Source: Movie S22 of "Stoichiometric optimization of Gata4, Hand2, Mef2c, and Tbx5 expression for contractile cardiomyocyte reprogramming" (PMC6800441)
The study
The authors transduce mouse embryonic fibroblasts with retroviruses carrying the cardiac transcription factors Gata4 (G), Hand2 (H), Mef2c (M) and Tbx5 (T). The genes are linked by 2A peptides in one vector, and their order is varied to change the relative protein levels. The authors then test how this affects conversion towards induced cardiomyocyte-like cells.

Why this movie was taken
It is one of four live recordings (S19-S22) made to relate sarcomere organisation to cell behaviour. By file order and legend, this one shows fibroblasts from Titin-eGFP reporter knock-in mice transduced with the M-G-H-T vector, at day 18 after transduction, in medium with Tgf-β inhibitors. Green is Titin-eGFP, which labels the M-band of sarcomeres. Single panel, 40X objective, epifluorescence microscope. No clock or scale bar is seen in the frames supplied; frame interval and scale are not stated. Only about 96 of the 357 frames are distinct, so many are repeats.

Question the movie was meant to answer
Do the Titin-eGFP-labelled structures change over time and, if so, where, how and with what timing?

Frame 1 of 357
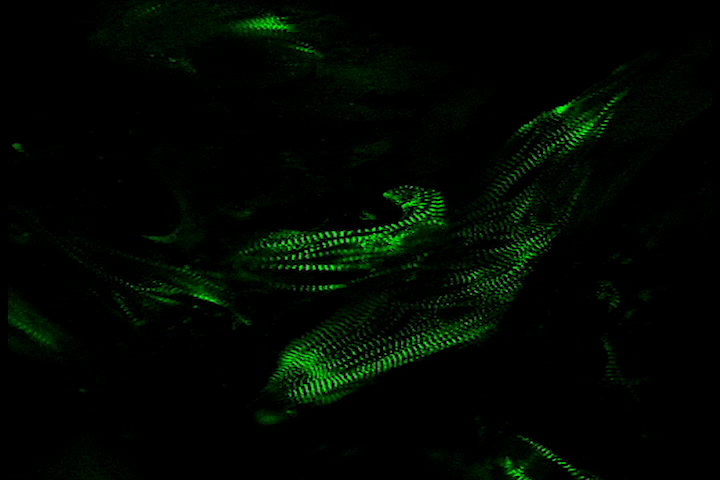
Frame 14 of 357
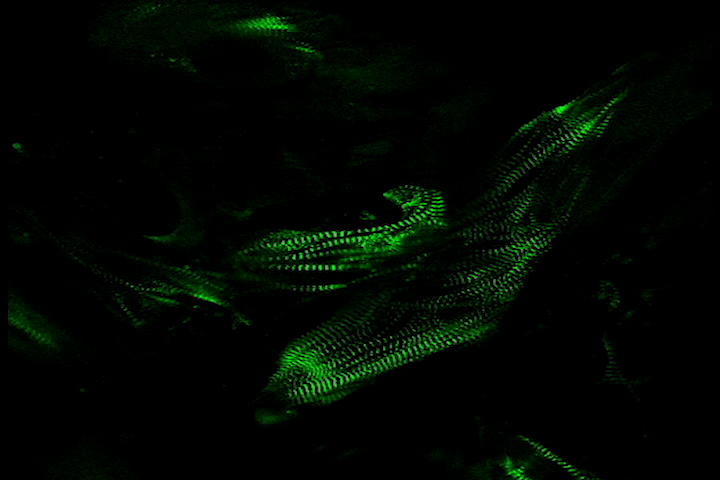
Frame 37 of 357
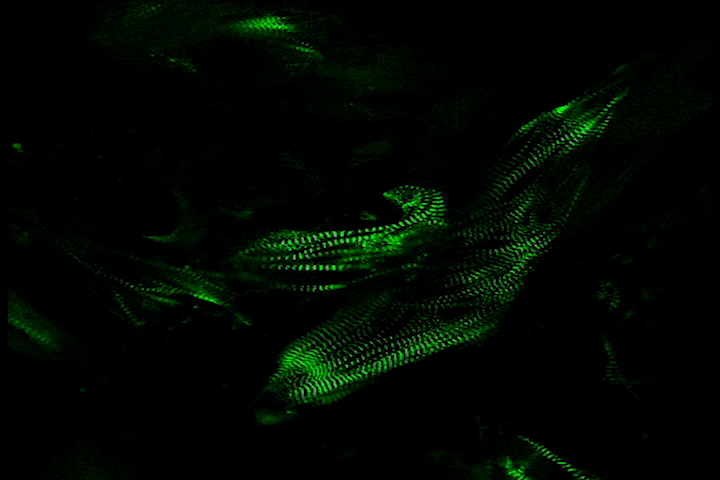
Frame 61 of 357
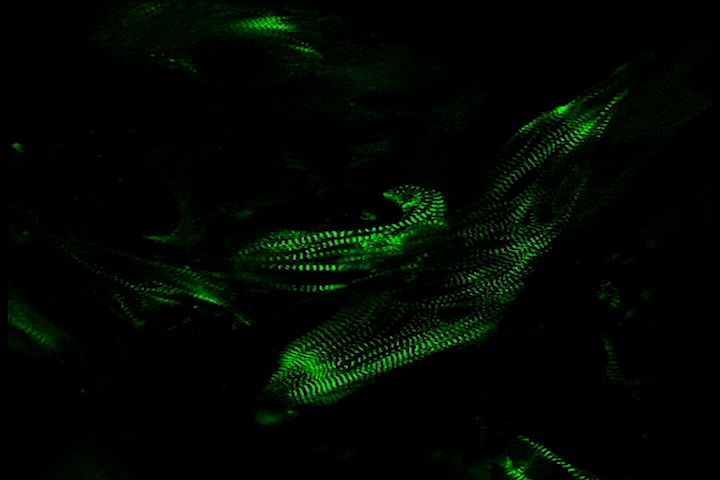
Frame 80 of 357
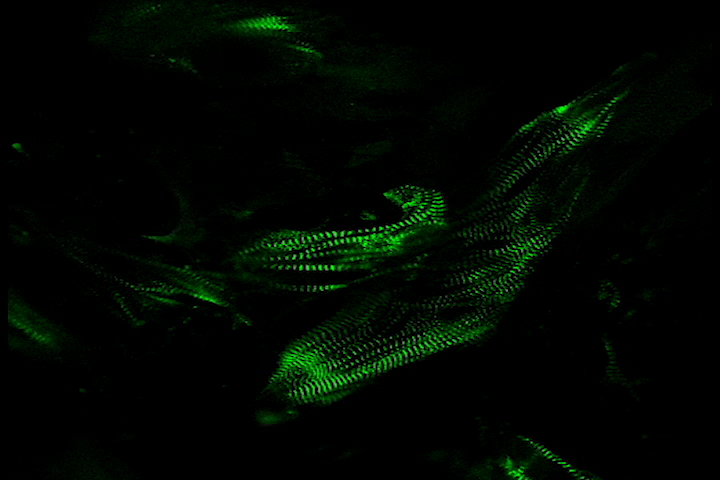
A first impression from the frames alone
Sarcomeres shorten and stretch within the same fibril while the fibril keeps its length and the cell does not beat as a whole. My notes record M-band gaps shortening by about 10-30% while others in the same fibril lengthen by 15-50%. Tracked fibrils in the arm and middle keep their length within about 2%, and both ends of the cell hold. Well-ordered sarcomeres are therefore active but do almost no external work. In stem-cell-derived cardiomyocytes on stiff substrates a similar tug-of-war is known. Here it occurs in reprogrammed fibroblasts and patch by patch. Poor excitation spread, firm attachments, or both could explain it. If general, it would mean that sarcomere order is a poor stand-in for functional conversion.

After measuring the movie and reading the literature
Patchy sarcomere twitching is probably a scanning artefact
In one reprogrammed cell the patches of sarcomeres that seem to twitch alone lie along image rows rather than along muscle fibrils, as expected if the picture was built up slowly line by line while the cell moved, so this movie cannot show whether the cell beats as a whole.

The claim needs a recording fast enough to time a beat, and this file has none: neither frame interval nor scan speed is given. Whether the cell beats as a whole is therefore untested. What can be tested is whether the apparent patches follow fibrils, as local sarcomere activity should, or image rows, as slow line-by-line recording would give.

The first reader's gap changes are present. The file holds 30 source images, played twice. In four traced fibrils of the large cell, gaps vary over roughly -18 to +23%, and segment length varies by 0.6-2.2% SD. In the arm, gap SD is 16.9% in moving rows and 2.8% in quiet ones; the lower bundle and upper edge have a higher floor. Typical lengthening of 15-50% was not found.

The patches follow rows. This is so in 5 of 5 regions of two cells, and is decisive in two, the arm and middle of the large cell, where fibrils slope at about 40 degrees: motion is correlated over 56 and 72 px along the row but 17 px at 45 degrees. Left and right parts of that cell move in the same rows (r=0.47, null maximum 0.078). Simulated row-scanned beating gives such bands. One pair of cells sharing rows does not share bands, so jitter is unlikely. All 3 other Titin-eGFP movies show row elongation, uncorrected for fibril direction.

Several results go against a simple whole-cell beat. Row correlation fades sooner than in the simulation. The expected asymmetry is present in 2 of 4 movies, and the left/right peak is shifted in S20 and S21. No beat period was established. Displaced runs along fibrils are short, and a rigid shift under-predicts compression in the arm. The legend says epifluorescence. The brightfield movie S9 lacks the strong bias but is a weak control.

I therefore put row-sequential recording at about 78% as the main cause of the patchiness in S22, and a broad, roughly synchronous beat at about 60%. Some real uneven strain may coexist: one horizontal fibril in the second cell showed neighbouring gaps of opposite sign in 2 of 30 images. Such tug-of-war is known in stem-cell-derived cardiomyocytes filmed at 66 Hz (PMC13574337), and row-by-row motion distortion is known too (PMC13289718).

The paper says beating cells were chosen for filming. This one movie gives no ground for calling the cell active but not beating, or for calling sarcomere order a poor stand-in for function.

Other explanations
1. Real local tug-of-war with no whole-cell beat (first reader): about 0.1 as main cause. For: gaps of both signs, short displaced runs, mixed signs. Against: patches follow rows across separate fibrils. Constant segment length does not decide: a scanned rigid shift with no strain gives 0.6-1.1% SD, arm 0.9%; the middle and edge SDs (2.0, 2.2%) were not simulated.
2. Real uneven strain during a broad beat, on top of the scan effect: about 0.5 that some exists; compatible with the best explanation. For: excess compression in the arm; in one horizontal fibril of the second cell, almost one image row, neighbouring gaps were +12/-19% and +12/-15% in 2 of 30 images (20, 27), against 1.5% SD in 11 quiet images. Against: one fibril, 8 bands, 6.75 px spacing.
3. Stage vibration or scanner jitter: about 0.04. Against: two cells share rows but not bands (one pair). A stationary object in the same rows was not tracked separately.
4. Focus change or tilt: about 0.04. Against: M-bands remain sharp in displaced rows and tilt has no reason to follow rows. No z data.
5. Interlace or codec effect: about 0.04. Copies differ by about 0.3 grey levels, 2.2-3.7 between source images. S9 lacks a strong bias (at 20 px 0.35 vs 0.30; S22 0.51 vs 0.01), but it is brightfield with few distinct images, so a weak control.

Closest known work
Nearest opened: PMC13574337. Reporter hiPSC-cardiomyocytes on 5-85 kPa gels, filmed at 66 Hz by confocal: stiff gels inhibit whole-cell contraction while sarcomeres compete in a tug-of-war. Same: gaps of both signs within a fibril. Differs: each beat is resolved there; here about 3.5 moving bands fall in one image. What would be left as new is only the cell type (reprogrammed fibroblasts), and this movie does not establish it.
PMC13289718 (opened): point-scanning, line-scanning and rolling-shutter images are distorted by motion because rows are captured in sequence. Same mechanism as my explanation, so the artefact itself is known; differs in subject.
PMC6201912 (abstract only): intraframe warp in raster-scanned retinal images.
PMC7687892 (abstract only): sarcomere oscillations in warmed neonatal rat cardiomyocytes, too fast to test here.
Searches returned no paper on tug-of-war in reprogrammed fibroblasts, which is not proof of absence.

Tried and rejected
Dense optical flow gave no output. Small-motion flow located motion only; displacement approaches half the M-band spacing, so signs are insecure. Fixed beat period across images: not significant (cell 1 0.121, permutation median 0.139; cell 2 0.143, median 0.148). Within-image recurrence: 122 and 131 rows in S22 just above the 99% null; none above it in S19-S21. Derivative asymmetry absent in S20 and S21. Band counts are lower elsewhere: 24, 66 and 22 bands in 30 images of S21, S19 and S20. Structure-tensor angles were wrong (dominated by fibril edges), so the local-patch simulation was elongated along wrong axes, though not along rows; I used traced paths for fibril angle. Rigid-shift simulation under-predicts arm compression. Frame-to-frame persistence of displacement was weak or absent (lower 0.253 vs base 0.247; arm 0.203 vs 0.109). Beat rate was not readable from S9. Not done: fibril-direction-corrected test in S19-S21, tracking of cell ends, a correctly oriented patch simulation, a stationary-object control.

